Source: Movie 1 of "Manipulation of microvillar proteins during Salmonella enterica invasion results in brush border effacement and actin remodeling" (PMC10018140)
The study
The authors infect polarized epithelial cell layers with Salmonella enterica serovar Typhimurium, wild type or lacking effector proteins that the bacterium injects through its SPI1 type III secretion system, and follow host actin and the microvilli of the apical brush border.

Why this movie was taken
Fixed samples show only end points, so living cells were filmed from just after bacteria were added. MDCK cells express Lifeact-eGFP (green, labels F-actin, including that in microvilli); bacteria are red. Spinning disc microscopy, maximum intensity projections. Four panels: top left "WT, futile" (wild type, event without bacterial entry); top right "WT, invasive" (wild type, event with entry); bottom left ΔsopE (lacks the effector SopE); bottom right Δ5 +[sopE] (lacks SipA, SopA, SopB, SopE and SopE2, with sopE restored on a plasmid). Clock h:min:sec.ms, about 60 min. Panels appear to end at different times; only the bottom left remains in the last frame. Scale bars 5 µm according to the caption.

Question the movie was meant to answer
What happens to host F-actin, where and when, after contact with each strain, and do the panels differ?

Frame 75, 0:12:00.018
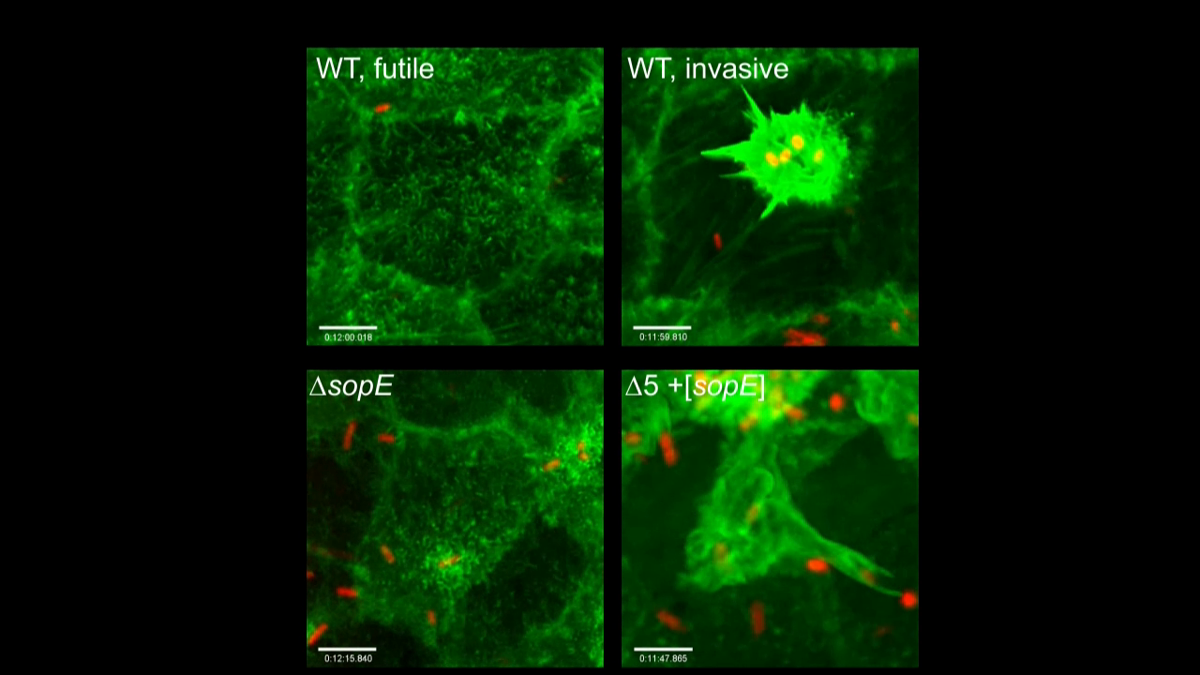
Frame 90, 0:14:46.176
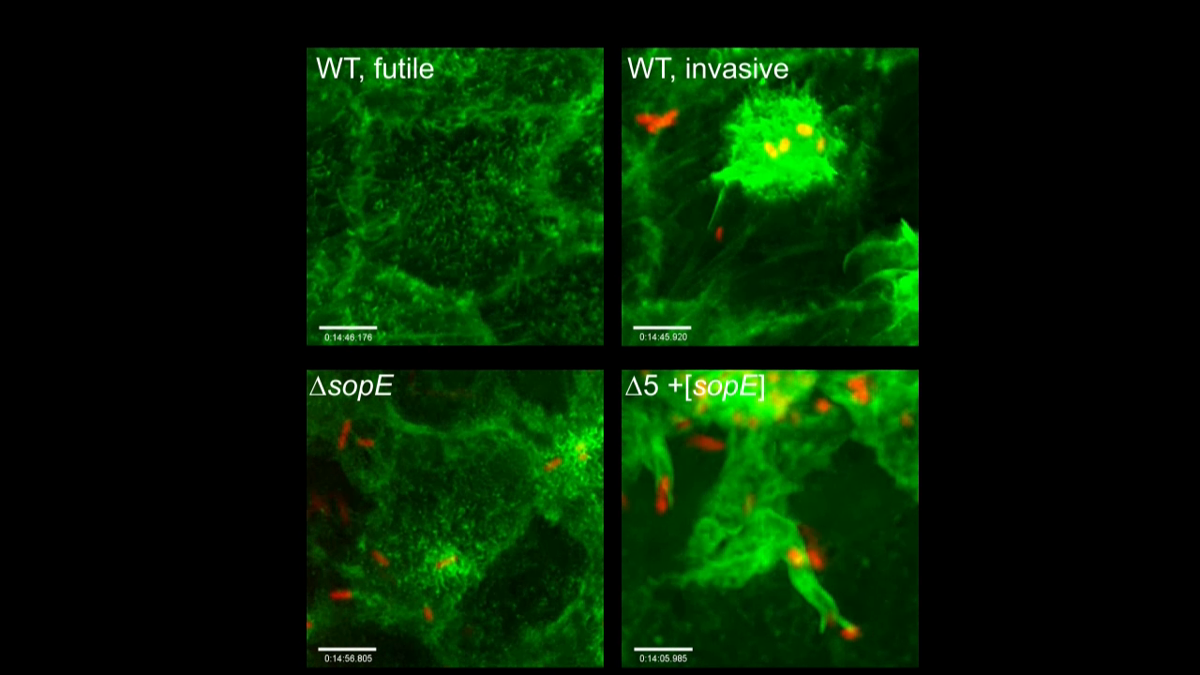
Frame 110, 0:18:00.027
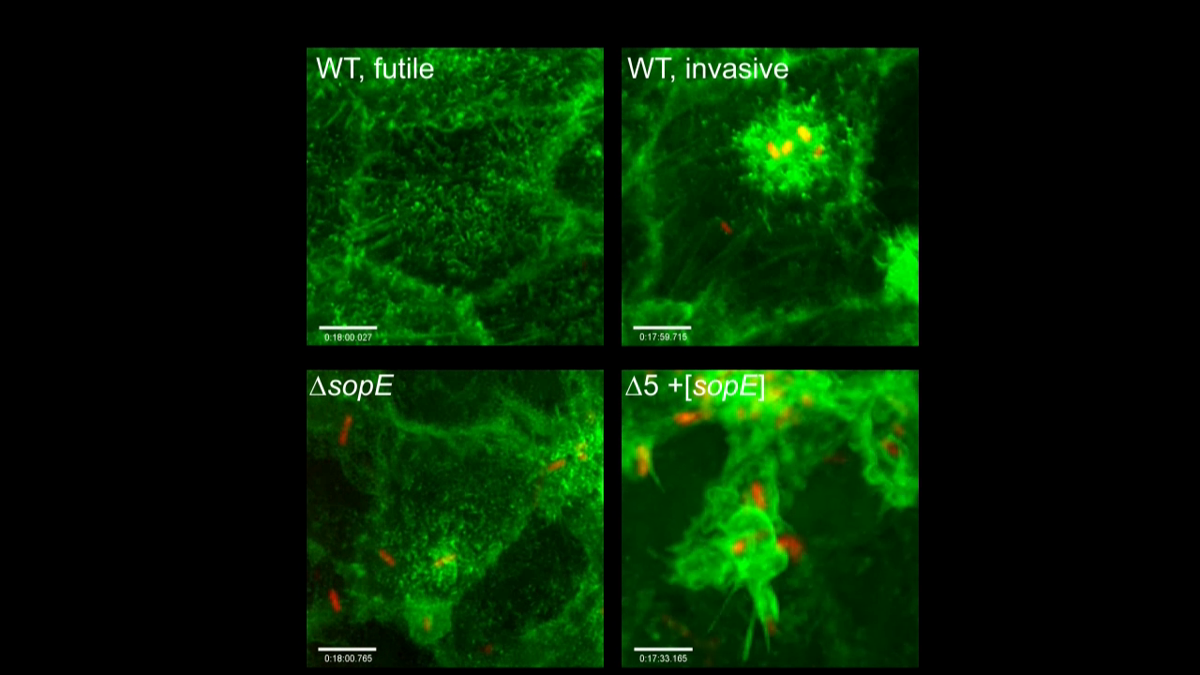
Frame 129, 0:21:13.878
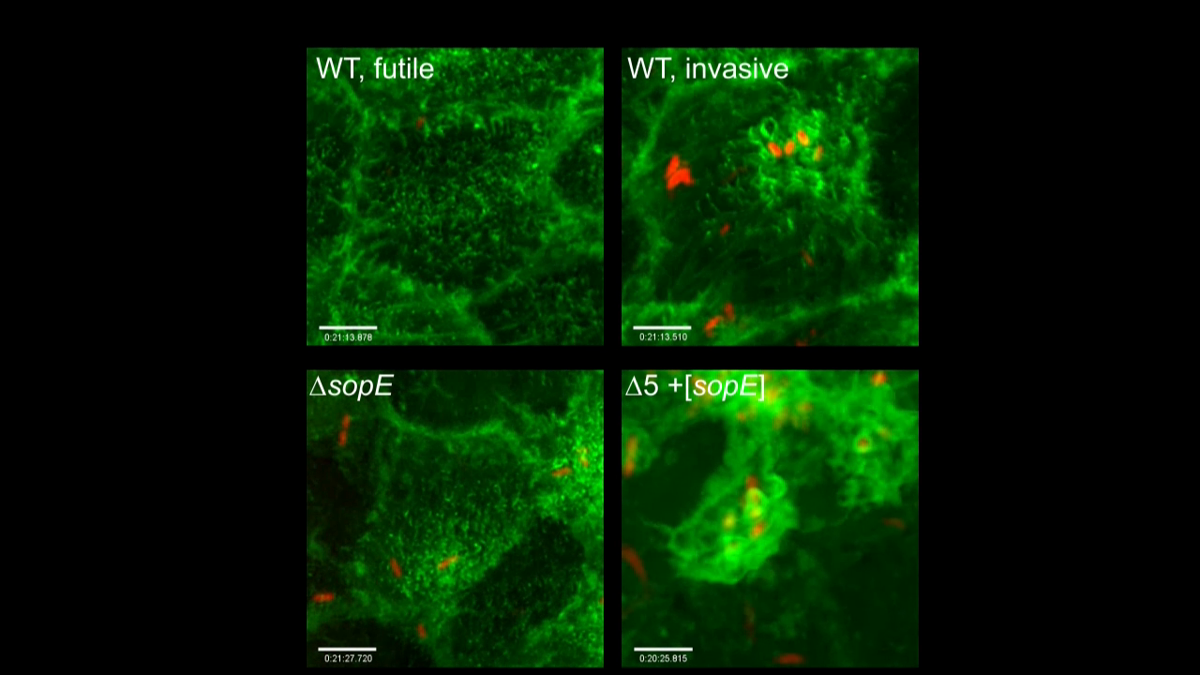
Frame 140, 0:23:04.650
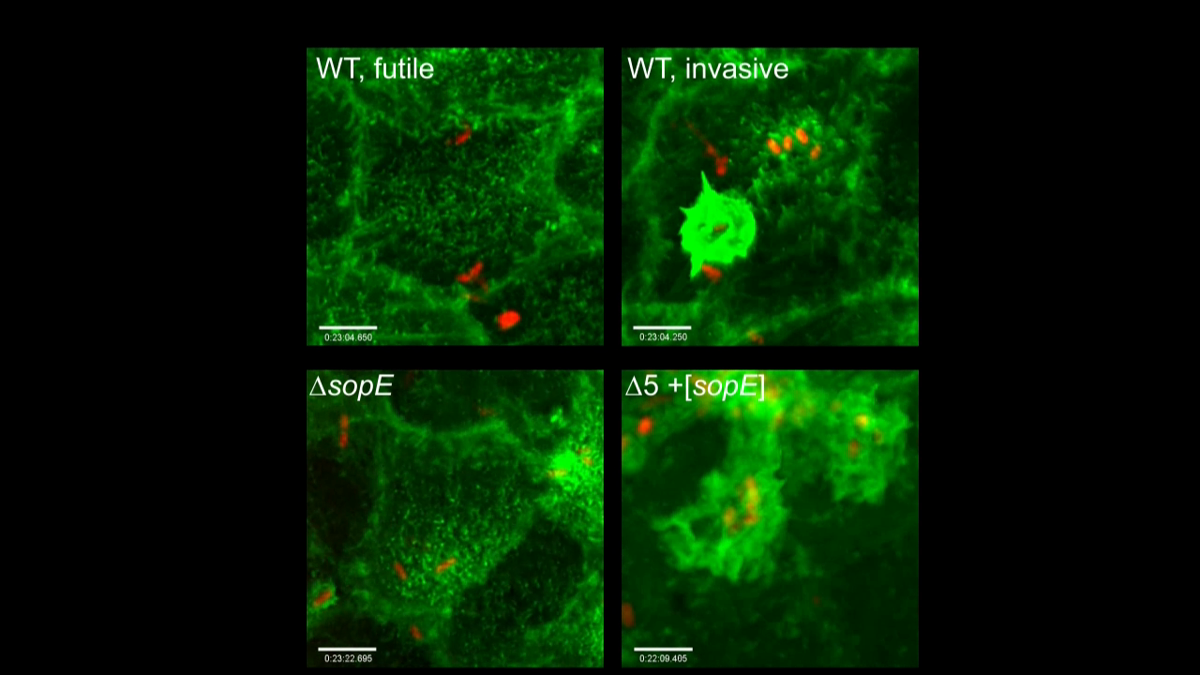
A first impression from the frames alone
One host cell raises its ruffles in series, and waiting bacteria fire only when the previous ruffle is compacting or gone. Seen: ruffles start at about 4:37, 21:41, 32:45 and 58:36. The second founder is docked from 6:28, throughout the first ruffle's peak and compaction, and fires after that ruffle has broken into rods. The third founder docks at 27:41 while the second ruffle is large and fires as its central slit closes. The second ruffle then falls from about 10 to 6 µm within 83 s while the third grows, faster than the first dissolved with no competitor. Inference: a full ruffle may hold a shared resource (actin monomer, Arp2/3, WAVE, membrane or tension reserve), so a new site must wait and then speeds up dismantling of the old one. The cell would have a refractory period, and the lag would not be set by effector delivery alone as the notes assume. With only four events this could be chance.

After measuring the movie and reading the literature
Salmonella ruffles in one cell come in turn
In one filmed cell, four Salmonella-induced actin ruffles rose one after another, and in both handovers measured the old actin faded faster once the next ruffle began, but attached bacteria waited as long when no ruffle was up, so the movie gives no good evidence that a ruffle holds back the next one.

First, what is missing and what went against. There is one WT cell, no effector or actin-monomer reporter, and no induced second ruffle, so no cause can be tested. In ΔsopE, ruffles followed by another fade no faster than ruffles that are not (0 of 2).

An MDCK cell in "WT, invasive" raises four ruffles in an hour, at 4:37, 21:41, 32:46 and 58:36. The first reader saw this correctly, and saw that founders two and three were already attached. The proposal was that a full ruffle makes waiting bacteria wait, and that the new ruffle then hastens loss of the old one.

The waiting part fails its simplest control in the same cell. Three of five followed bacteria waited with no ruffle up: at least 4.6, 11.5 and 15.7 min. The two that waited partly beside a ruffle took 15.2 and 5.1 min. A ΔsopE founder seems to have sat about 30 min, mostly without a bright ruffle in its cell, though a faint ring appeared near 17:14. Ruffle 3 ignited with ruffle 2 at 82% of its peak area. In Δ5+[sopE] a new ruffle grew while the upper one still expanded, apparently on the same cell. Random onsets look this orderly in 6-11% of simulations, uncorrected for noticing the pattern first. Founder 2's long wait and two ΔsopE onsets near the preceding peak keep gating from being excluded.

The dismantling part is seen in 2 of 2 WT handovers. Ruffle 1's residue went from 0.05 to 0.57 log loss per min as ruffle 2 rose; ruffle 2 went from 0.07 to 0.69 as ruffle 3 rose; ruffle 3, with no successor, stayed at or below 0.20. Only the second is ruffle beside ruffle. Ruffle 2 had begun to shrink beforehand, clipping and a fixed background can steepen late slopes, and ΔsopE disagrees. So the successor did not start the decline; whether it sped it is about 30% likely, and a shared actin supply is inference.

The source paper argues that ruffles drain G-actin and microvilli then collapse. Its stills end at 20 min, before ruffle 2, and the passages read do not mention successive ruffles. Figure 6, which includes related infected cells, was not opened. Of the papers opened, the source is nearest; PMC3406100 concerns recruitment to ruffles. What is left as new is a correlation in one WT cell.

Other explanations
Gating by a full ruffle: about 10%. For: founder 2's wait, serial order. Against: equal or longer waits without a ruffle (3 of 5 followed bacteria), R3 igniting with R2 at 82% of peak area, Δ5+[sopE] overlap.
Intrinsic collapse, unrelated to the successor: about 55% for the dismantling part. For: R2 shrinks before R3; ΔsopE ruffles collapse in about 1-1.5 min alone. Against: slope changes at the successor's onset in 2 of 2 WT handovers.
Measurement effect (clipped peaks, fixed background, shared masks): about 15% for the dismantling part. For: 26% saturation in R2. Against: R2 also falls fast in plain area, 76 to 22 µm2 in 111 s.
Whole-cell delay by effectors already injected: about 5%; untested, no reporter.

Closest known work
PMC10018140 (source, passages opened) is nearest: same cell, and ruffles draining G-actin at the cost of microvilli. Left as new: faster loss of an earlier ruffle's actin when a later one starts, 2 of 2 handovers in one WT cell, correlation only.
PMC3406100 (opened at passages): bacteria gather on an existing ruffle and invade cooperatively. Same: a ruffle affects later bacteria. Differs: recruitment to that ruffle, not delay or competition elsewhere on the cell.
PMC6586355 (not opened, abstract only): actin networks compete for a limited pool on beads.
PMC11006906 (not opened, abstract only): membrane reservoirs feed ruffles; an alternative shared resource.

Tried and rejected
Repeated frames as a cause: they are padding, and onsets were read from the panel clock. Circular windows overlapped; nearest-site masks replaced them, but R1 and R3 masks still overlap, so R1 values after R3 onset were not used. Random-onset simulation gave 6-11%, docked-time weighting 31%. A possible second site at lower right during R3 looked like an extension of R3 and was not counted; if separate, it is another overlap against gating. ΔsopE decay with and without successor: no acceleration (after a script error). A search on earlier-infected cells being more vulnerable returned nothing relevant. Not run: tracking of bacteria, refit of slopes with other backgrounds, opening of Figure 6; no calls remain.

